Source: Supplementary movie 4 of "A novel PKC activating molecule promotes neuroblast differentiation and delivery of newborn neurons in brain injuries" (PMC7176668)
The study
The authors test EOF2, a plant-derived diterpene that activates protein kinase C (PKC), for effects on growth factor release from cultured cells, on neural progenitors in culture and on injured mouse brains.

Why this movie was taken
It is one of a set of time-lapse release assays. Serum-starved human HEK293T cells express neuregulin 1 (NRG1) with mCherry near its N-terminus (ectodomain) and GFP at its C-terminus (inside the cell). By the paper's text, these cells received the classical-PKC inhibitor Gö6976 (1 µM), then EOF2 (5 µM) 30 min later. The caption gives only the movie number, so the treatment comes from the text. Pixels show the mCherry/GFP ratio in pseudocolour, from red to blue (red presumably high); loss of the mCherry-labelled ectodomain would lower the ratio. Single panel, 40× objective. The methods give one image per minute and the figure covers 180 min, matching 180 frames; no clock is printed and the moment of EOF2 addition is not marked. Scale not given.

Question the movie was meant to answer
With classical PKC inhibited, does the mCherry/GFP ratio in the cells change over time with EOF2, and if so how and where?

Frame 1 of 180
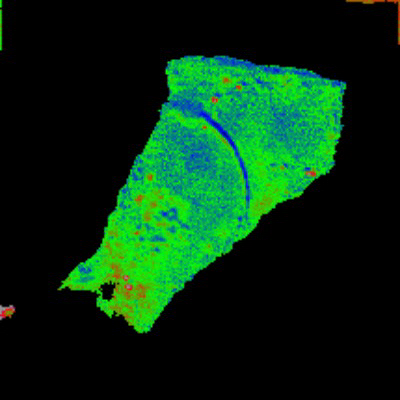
Two HEK293T cells lie pressed together, both expressing NRG1 with mCherry on the ectodomain and GFP on the cytoplasmic tail. Pro-NRG1 normally reaches the plasma membrane, where metalloproteases such as ADAM17 can cut it, freeing the growth factor domain and leaving the tail. A similar probe sits mainly at the HEK293T surface and loses ratio within an hour of phorbol ester [PMC4929465]. Gö6976 blocks only classical PKCs, whereas NRG1 cleavage is attributed to novel PKCδ [PMC8115324] and EOF2 is reported to activate novel PKC [PMC11702051]. A fall here would therefore fit a novel-PKC route; a steady ratio would point to classical isoforms.

At the start most of the cytoplasm has an intermediate ratio, so ectodomain and tail are largely present together. The curved cell-cell contact and part of one free margin are already low, which could reflect basal cleavage, but a thin higher-ratio rim beside the contact suggests slight channel misregistration. Each cell has a broad lower-ratio central area, probably over the nucleus. High-ratio puncta, densest toward the tapered end of one cell, are probably acidic endosomes or lysosomes, where GFP is quenched and mCherry persists, as reported for that probe. One frame sets only the baseline.

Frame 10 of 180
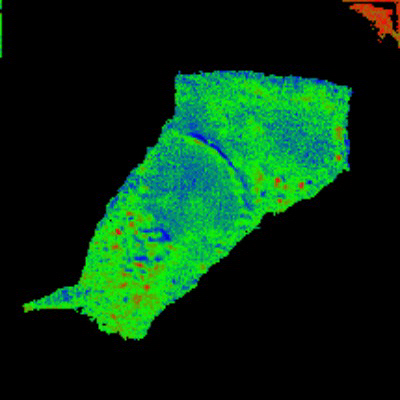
Both cells keep most ectodomain and tail together over these nine minutes: most of the cytoplasm holds its intermediate ratio, and the share of the pair at low ratio rises only from about 9% to 12%, so there is no sign of bulk NRG1 shedding. Because the time of EOF2 addition is unmarked, this could be a pre-stimulus baseline or the very start of a response.

The pair is nevertheless active. The lower cell pushes its tapered end outward into a longer, thin process, probably by actin-driven protrusion. High-ratio vesicles keep changing position, and several now sit in the upper cell near the contact's inner end, on the concave side of the pair, as expected for ongoing vesicle traffic rather than net release.

The low-ratio line along the contact becomes thinner and shorter as the boundary changes shape, the opposite of growing ectodomain loss there. Its persistent high-ratio edge, and low spots beside some moving vesicles, favour channel offset or motion between exposures, weakening the earlier suggestion of basal cleavage at this contact.

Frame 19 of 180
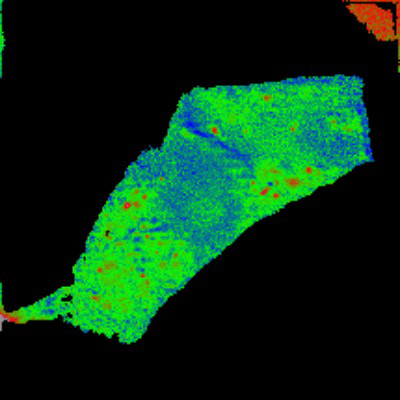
The two cells still hold most of their ectodomain with the tail by about 18 minutes: the low-ratio share of the pair creeps up only from about 12% to 13%, so bulk shedding is not evident, though a slow drift cannot be excluded. A brief rise at frame 17 lasts one frame in both cells and is probably an imaging fluctuation.

What changes is their shape and traffic. The lower cell extends its thin process until the tip meets signal at the field edge, probably another cell. The tip's high ratio could mean ectodomain-rich cargo, but weak GFP in so thin a structure would also raise it. In the upper cell, vesicles near the inner end of the contact gather and separate again, while others appear near the contact and deeper in the cytoplasm, more consistent with trafficking than release.

The contact straightens as the cells rearrange, and its inner part becomes hard to trace. Its high-ratio edge has largely faded while the low line persists, so I leaned too firmly on channel offset; local ectodomain depletion there remains possible. The lower cell's central low-ratio zone now reaches its free margin, perhaps through nuclear repositioning or cell thinning.

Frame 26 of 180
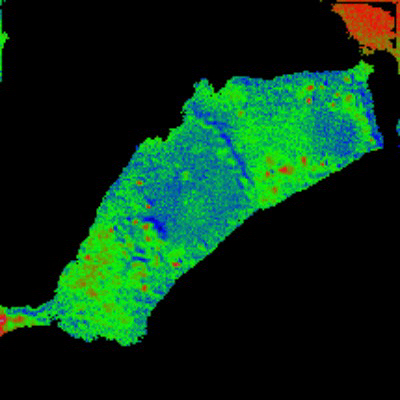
Both cells keep most of their ectodomain with the tail by about 25 minutes, but the low-ratio share of the pair has edged up to about 17%, from 9% at the start. The drift is small, slow and centred on vesicle-poor areas. The unmarked EOF2 addition prevents saying whether it precedes the drug.

The cells meanwhile remodel their boundary. The low-ratio contact, broken at first, becomes a curved line traceable almost to the free margin, so its earlier loss from view was temporary, probably reflecting changing overlap or membrane tilt. Local ectodomain depletion remains possible, but scattered higher-ratio spots along the lower cell's side keep channel offset or motion in play.

The upper cell extends a small protrusion from its far corner while a high-ratio neighbour spreads toward it, probably by actin-driven exploration. High-ratio vesicles accumulate near that end, consistent with trafficking or lysosome repositioning. In the lower cell, the low-ratio patch seen intermittently since the first minutes, between the presumed nucleus and the vesicle-rich cytoplasm, persists. This internal position does not by itself indicate surface release; moving organelles or local tail enrichment could explain it.

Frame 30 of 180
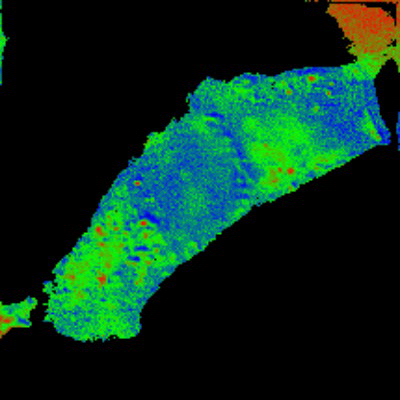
The pair changes its attachments over these four minutes. The upper cell's corner protrusion meets the high-ratio cell, and their junction broadens into an intermediate-ratio bridge, probably through actin-driven spreading and adhesion. At the opposite end, the thin link narrows, breaks beside the lower cell and leaves a widening gap, probably by retraction, although a strand too dim for the ratio mask could remain. Because the stub stays with the off-field cell, at least part of the process I assigned to the lower cell may have been the neighbour's.

The ratio barely changes up to frame 29, when about 16% of the pair is low. It then drops abruptly in frame 30 throughout both cells and, more weakly, in the high-ratio neighbour. A simultaneous step in less than a minute, deep inside three cells, is more likely a focus or exposure fluctuation than ectodomain loss, which should build up where protease meets NRG1 at the surface. High-ratio vesicles thin out at the upper cell's far end, leaving a lower ratio there that cargo departure can explain. The internal low-ratio patch shrinks and shifts beside moving vesicles, favouring organelle movement over cleavage there.

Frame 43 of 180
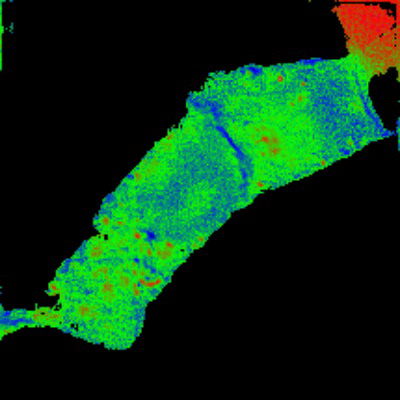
Both cells hold their ratio over these 13 minutes. The abrupt dip at frame 30 is gone by the next frame, and the low-ratio share of the pair then stays near 17–19%, modestly above its starting value. A rise at frame 43 is again confined to one frame and shared by both cells and the neighbour, so it is probably not recovery of ectodomain. If recording began with Gö6976, EOF2 would arrive near the start of this interval, but no prompt change follows.

The lower cell regains its link with the off-field cell. A faint thread appears, is lost, then returns by frame 39 and thickens into a bridge, probably as actin-driven protrusions meet and adhere. The upper cell keeps its other junction.

The cell-cell contact stays low and sharpens, leaving local ectodomain depletion possible. In the lower cell, an elongated high-ratio structure, probably a tubular or fused vesicle compartment, persists from frame 39 beside low-ratio patches. That pairing favours organelle sorting or motion between exposures over cleavage there.

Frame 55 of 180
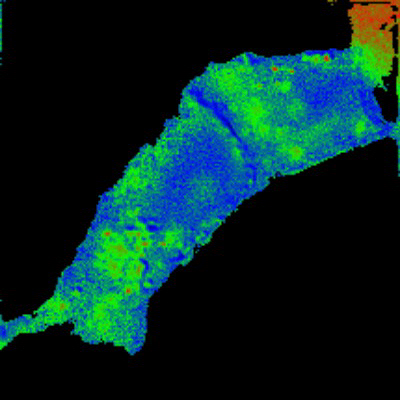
Both cells begin a slow decline in ratio: the low-ratio share of the pair rises from about 17% to 23% by frame 53, mainly over the presumed nuclei and other vesicle-poor areas. There, surface NRG1 should contribute more of the signal, so gradual shedding is possible. If EOF2 entered 30 minutes into recording, this follows it by about 20 minutes, although Gö6976 is present; a PKC route insensitive to it, basal cleavage, photobleaching or cargo shifts remain alternatives.

The much sharper fall in frame 55 is different. It appears within one minute, between frames 54 and 55, and lowers both cells and the high-ratio neighbour together. Like the dip at frame 30, it is probably a focus or exposure fluctuation rather than cleavage.

Vesicles in the lower cell gather toward the middle of its tapered half, and a few high-ratio puncta survive the drop. The elongated compartment is lost from view early on, probably by remodelling or moving out of focus. The bridge to the off-field cell broadens at its base, suggesting continued spreading. The low contact line persists, but its deepening at frame 55 accompanies the general fall.

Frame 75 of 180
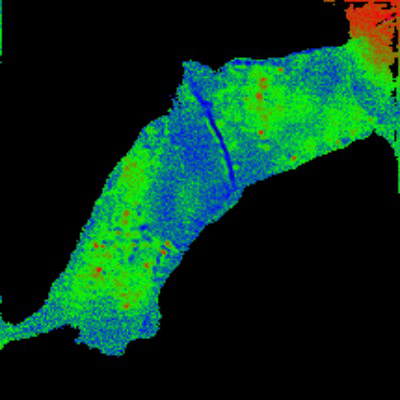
The dip at frame 55 ends within a minute: both cells and the high-ratio neighbour recover by frame 56, so it was not NRG1 shedding. Beneath it, a slower fall continues. The low-ratio share of the pair grows from about 23% to 30% by frame 75, spreading through the presumed nuclear regions and margins, while the vesicle-rich cytoplasm keeps its ratio. If EOF2 went in 30 minutes after recording began, this is about 45 minutes of treatment. The pattern could be gradual loss of surface ectodomain despite Gö6976, as a novel-PKC route would allow, but cargo withdrawal or thinning would look similar. Uniform mCherry bleaching fits less well because the vesicles and the neighbour do not follow the fall.

Trafficking continues: high-ratio vesicles in the upper cell gather by frame 65 into a loose row facing the contact, while those in the lower cell spread along its outer side. The upper cell also closes the gap toward its neighbours, probably by spreading and adhesion, and the lower cell's thin bridge weakens and then thickens again.

The contact stays low as the cytoplasm recovers, so its signal is local; a high-ratio edge reappearing beside it keeps channel offset possible alongside ectodomain depletion.

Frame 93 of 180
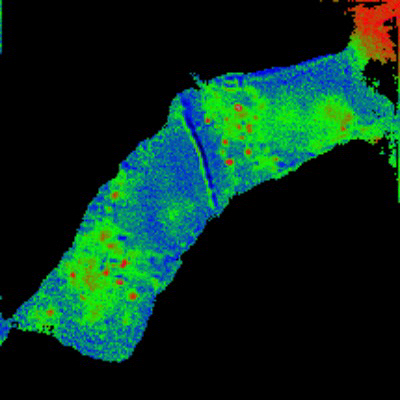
Both cells keep losing ratio outside their vesicle clusters: the low-ratio share of the pair rises from about 30% to 36% over these 18 minutes, while the vesicle-rich cytoplasm stays high. If EOF2 entered 30 minutes into recording, the fall has lasted through about an hour of treatment with classical PKCs inhibited. Slow surface shedding through other PKCs is possible; the movie alone cannot separate it from basal loss or redistribution. A deeper drop at frame 80 lasts only one frame.

The cells also redistribute their cargo. The upper cell's row of high-ratio vesicles breaks up and regroups nearer the contact, while a second high-ratio area builds at its far end from about frame 87. The lower cell's vesicles withdraw toward its tapered half, and the cytoplasm they leave falls in ratio, so organelle transport probably contributes to the local decline.

The upper cell's closure toward its neighbours proves temporary: a gap reopens by frame 78 and persists, probably through retraction. The lower cell rounds out its ruffled base while its bridge thins almost to breaking. The low contact line broadens as its high-ratio edge strengthens; that pairing favours channel offset, though local ectodomain loss remains possible.

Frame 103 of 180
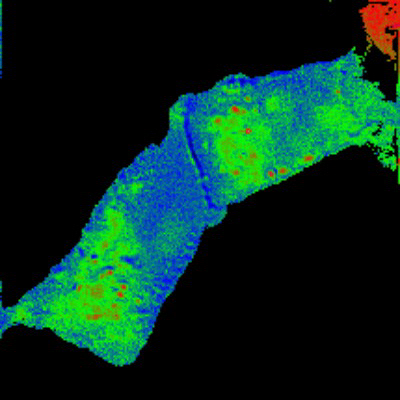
Both cells continue their slow ratio fall: about 40% of the pair is now at low ratio, up from 36% ten minutes earlier, although the vesicle-rich cytoplasm still stays high. The upper cell's middle falls from about frame 100 as its high-ratio cargo consolidates near the contact. The lower cell's vesicles stay in its tapered half while its presumed nuclear region and inner margin drop. In both cells, gradual surface ectodomain loss and cargo redistribution could act together. Several vesicles line up along the upper cell's inner free margin, probably carried on microtubules; they remain visible there, so nothing shows them releasing cargo.

The cells also change their attachments. The lower cell's bridge breaks or thins below detection around frame 98, rejoins by about frame 100 and thickens, whereas the upper cell's corner separates from the high-ratio neighbour between frames 101 and 103, probably by retraction. A small bulge forms at the contact's inner end. The contact's high-ratio edge largely fades by frame 100 while its low line persists, so channel offset alone is again a less complete explanation and local depletion remains possible.

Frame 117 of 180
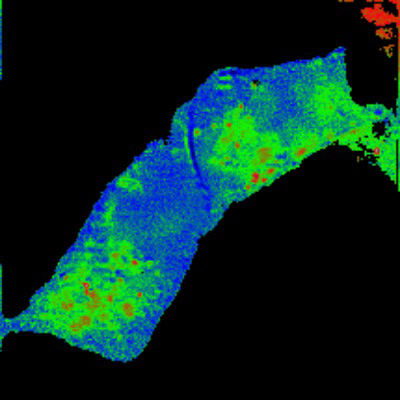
The lower cell shows its clearest lasting fall: roughly half its area is at low ratio by frame 117, against about 38% before frame 103, as the low zone expands across the presumed nucleus, toward the contact and along the inner margin. The upper cell falls less. This change outlasts a one-frame general dip at frame 105, so it is not that fluctuation. It could be accumulating surface ectodomain loss despite Gö6976, but the lower cell's vesicles are concentrated in its tapered half, and their absence elsewhere also lowers the ratio. Several broader high-ratio spots appear among them by frame 117, perhaps through clustering or fusion.

In the upper cell, cargo extends along the inner free margin from about frame 110, linking the group near the contact with the far-end area. Together they partly enclose a low-ratio zone, probably the nucleus, so the decline in its middle may owe much to cargo sorting.

The upper cell pulls its far edge into a smooth concave margin, leaving a narrower link to its neighbour, as expected when tension rounds a retracting edge. The high-ratio neighbour fragments by frames 115–117, through retraction or signal falling below the mask. The contact stays low, but its high-ratio edge returns on the lower cell's side, so channel offset again competes with local depletion.

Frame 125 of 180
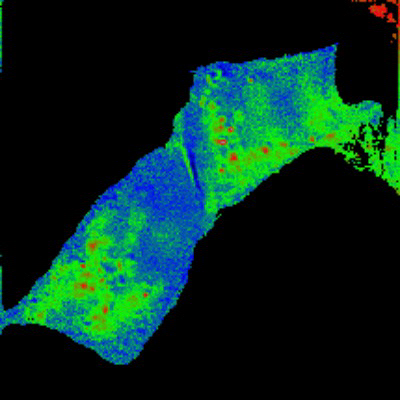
Both cells stop losing ratio over these eight minutes. The low-ratio share of the pair eases from about 49% to 42%, mostly in the upper cell as its vesicles spread, so net ectodomain loss is not advancing now, although the pair remains far below its starting state. If EOF2 entered 30 minutes into recording, this is over 90 minutes of treatment. A pause could mean that the cleavable surface pool is largely used, that cleavage and delivery balance, or simply that cargo is moving back over low-ratio areas.

The upper cell spreads its clustered high-ratio vesicles into two rows, one facing the contact and one along the inner free margin, wrapping round the presumed nucleus. The lower cell's cargo, compact in the tapered half at first, extends back beside its presumed nucleus from about frame 121. Such directed rearrangement is probably microtubule-based transport, and vesicles reaching a margin remain visible there.

The upper cell's link to its neighbour becomes perforated and almost severed by frame 125, through retraction or thinning below the ratio mask. The contact's low line persists while its high-ratio edge fades around frames 121–122, then shortens as that edge returns, so local depletion and channel offset remain unresolved.

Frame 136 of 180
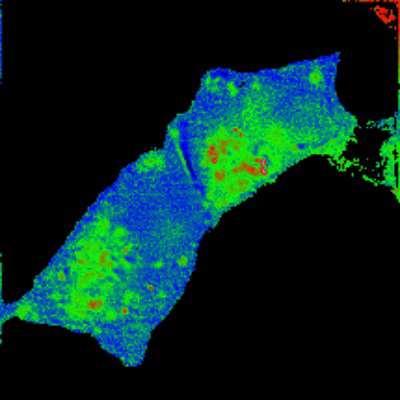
The upper cell concentrates its cargo again while the earlier ratio fall holds near a plateau: about 45% of the pair remains at low ratio by about 135 minutes. Its two vesicle rows collapse into a compact high-ratio group between the contact and the inner free margin, probably through microtubule-based transport. At the far end, the broad high-ratio area condenses into a rounded zone by frames 131–134, then largely disappears by frame 136 as the cytoplasm toward the main group rises. Cargo dispersal or a focus change explains this better than surface release from so interior a zone. The outer free margin and far corner end lower, which could be thinning, vesicle departure or limited ectodomain loss.

The link to the neighbour breaks up by about frames 131–132 and the upper cell's edge becomes blunt, probably by retraction. The lower cell draws its base into a narrower point, while its cargo loosens and isolated puncta appear near its inner margin. Its high-ratio area shrinks modestly, too little and too recently to call a renewed fall. The contact keeps its paired low line and high edge.

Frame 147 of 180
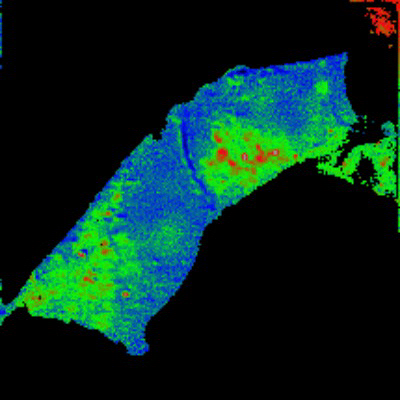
Both cells sort their cargo more sharply while the low-ratio share of the pair stays near 46%, so the earlier fall persists without advancing by about 146 minutes. The lower cell spreads its high-ratio vesicles into the base of its thin bridge and along its outer free margin, mainly from frame 145, probably by transport along microtubules. Its high-ratio area therefore grows, so the modest shrinkage at frame 136 was not the start of a further fall.

The upper cell keeps its brightest vesicles grouped between the contact and inner margin, where the strongest puncta multiply, while the adjoining middle cytoplasm falls and the boundary between them sharpens by frames 145–147. Cargo withdrawal or a thinner cell could produce this, though some ectodomain loss outside the vesicle-rich area cannot be excluded.

The upper cell smooths its outer shoulder, and strands from its neighbour approach its lower corner again, probably by protrusion. At the contact, the high-ratio edge fades by frames 145–147 while the low line extends inward, so channel offset alone explains it less well and local depletion stays possible.

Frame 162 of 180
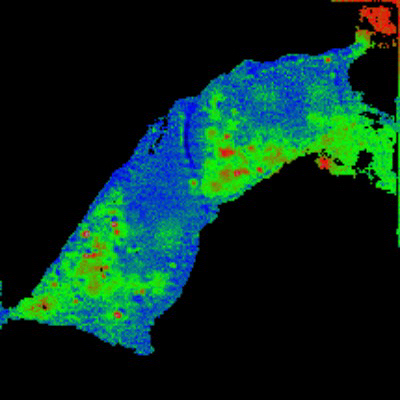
The upper cell rebuilds its corner attachment while the pair's ratio stays on its plateau, with about 43–49% of its area low by about 161 minutes and the vesicle-rich cytoplasm still high. If EOF2 entered 30 minutes into recording, over two hours have passed. Neither renewed loss nor recovery of the earlier fall is evident.

The corner draws out from about frame 155 and meets the high-ratio cell by frame 162, probably through actin-driven protrusion. The other link vanishes in frame 149 together with the high-ratio neighbour and is back in the next frame, so this was a display-mask gap rather than detachment; the link then broadens. Some breaks I attributed to retraction may likewise have been dimming below the mask.

High-ratio cargo settles along the upper cell's inner margin, while a few vesicles line the contact. The lower cell sends a branch of cargo toward its inner margin by frames 159–162, probably along microtubules. Small gaps in its outer margin beside the contact suggest thinning. The contact's low line shortens inwardly, which argues against ectodomain depletion spreading along it.

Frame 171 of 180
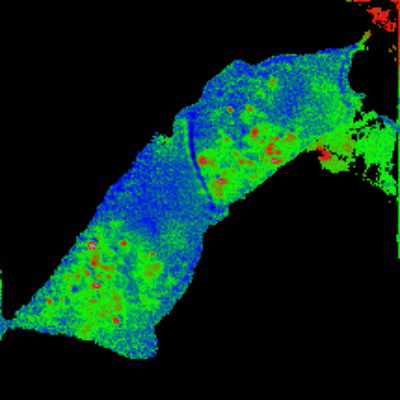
Both cells redistribute their cargo without further net ratio loss: the low-ratio share of the pair eases to about 40–42% by about 170 minutes, still far above its starting value. The lower cell disperses the cluster at its bridge base, mostly between frames 163 and 165, with a remnant fading by frame 171. Its cargo also withdraws from near the contact and fills in toward the inner side, so the lower ratio left behind is better explained by organelle transport, probably along microtubules, than by cleavage. The upper cell moves vesicles into its middle and its far-end cytoplasm rises slightly, opposite to continuing ectodomain loss.

The gaps in the lower cell's outer margin open into a notch by about frame 165, through retraction or thinning below the mask. The upper cell's corner link narrows and is broken by frames 169–170, but a thin strand reaches almost to the neighbour again by frame 171, so the attachment may persist below the mask. From frame 165 the contact's low line lengthens to the inner margin, reversing the shortening I used against spreading depletion; such reversals better fit changing membrane tilt or overlap, though local depletion remains possible.

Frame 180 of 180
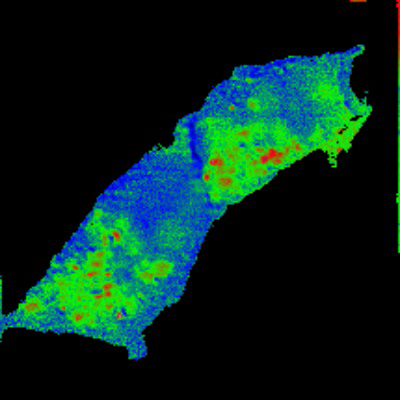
Both cells end with their vesicle-rich cytoplasm still high but about 44% of the pair at low ratio, against 9% at the start. Most of that fall came before frame 117 and has not reversed. If EOF2 entered at 30, this is about 150 minutes of treatment. Gradual loss of surface ectodomain could therefore have occurred despite Gö6976, as expected if NRG1 cleavage uses novel PKCδ [PMC8115324], but basal cleavage and cargo redistribution remain possible; proof needs matched controls. A general dip at frame 178 lasts one frame.

Cargo keeps moving. The upper cell's vesicles line its inner margin by frame 177, then cluster, while higher-ratio cytoplasm spreads along the contact. The lower cell refills its bridge base from frame 174, so the dispersal I noted was temporary. Its inner compartment becomes more isolated as the surrounding ratio falls, probably through organelle sorting.

The lower cell's base narrows to a stub, probably by retraction. The contact's low line loses its inner half by frame 180, again favouring changing membrane overlap over spreading depletion. Both neighbours vanish together in the last minute, leaving a straight-cut edge, as in frame 149, so masking is likelier than detachment.

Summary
NRG1 carries a cleavable ectodomain and a retained tail; PKC promotes metalloprotease shedding of the ectodomain. Here, two HEK293T cells lost ratio slowly and lastingly outside their vesicle clusters. The low-ratio share of the pair rose from about 9% at frame 1 to 17% by frames 26–43, 30% by frame 75, 36% by frame 93 and 49% at frame 117, then stayed near 40–49% to the end. The fall was clearest in the lower cell; vesicle-poor cytoplasm, presumed nuclear regions and margins changed most, while vesicle-rich cytoplasm and the high-ratio neighbour stayed high. General dips at frames 30, 55, 80, 105 and 178 each lasted one frame and were probably imaging fluctuations.

Meanwhile, cargo was repeatedly redistributed, probably along microtubules. The upper cell's vesicles regrouped near the contact and along the inner margin; the lower cell's stayed mainly in its tapered half, with an isolated inner compartment prominent at the end. Both cells remodelled their margins and neighbour links, though the ratio mask created some apparent breaks, as in frames 149 and 180.

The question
Partly. The ratio does fall, gradually and unevenly: slight drift in the first 45 minutes, most of the decline between about frames 45 and 117, then a plateau. It does not show that Gö6976 blocked release. In other work, NRG1 cleavage is assigned to novel PKCδ [PMC8115324] and EOF2 is reported to act through novel PKC [PMC11702051], so a fall despite Gö6976 would be expected; a similar NRG1 probe loses ratio within an hour of phorbol ester [PMC4929465]. The vesicle-poor location also fits loss from the surface pool.

Attribution to EOF2 is not secure. Some drift precedes the likely addition time, and no step marks it. On the same display scale, the mean fall here resembles that in companion movies 1 and 3 and is about half that in movie 2, but the treatments in those recordings are not stated with the files and their scales may differ. Uniform mCherry bleaching is disfavoured by the steady vesicles and neighbour, yet basal cleavage, thinning and cargo withdrawal remain possible. Addition time, separate channels and vehicle, EOF2-only and Gö6976-only comparisons would settle it.

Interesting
1. Both cells increasingly separate high-ratio vesicles from low-ratio surroundings. With a similar probe, mCherry-only dots disappear in bafilomycin, showing GFP quenching in acidic late endosomes [PMC4929465], so the vesicles probably do not report uncut NRG1 faithfully. They could mask surface release in a whole-cell average. LAMP1 and Golgi markers, bafilomycin and a pH-resistant tail tag would test this here.

2. By frames 136 and 180, both cells hold most cargo on corresponding sides of their presumed nuclei: the upper cell's faces the contact, while the lower cell's faces away from it. The pair may share a polarity axis, though two cells could align by chance. Golgi, centrosome and nuclear labels in many pairs, with and without nocodazole, would test this.

3. The contact keeps a low-ratio line that changes length and often carries a high-ratio edge. Local cleavage or tail retention is possible, but channel offset or membrane overlap is at least as likely. Bead registration, separate channels, a membrane marker and a metalloprotease inhibitor or cleavage-resistant NRG1 could decide.

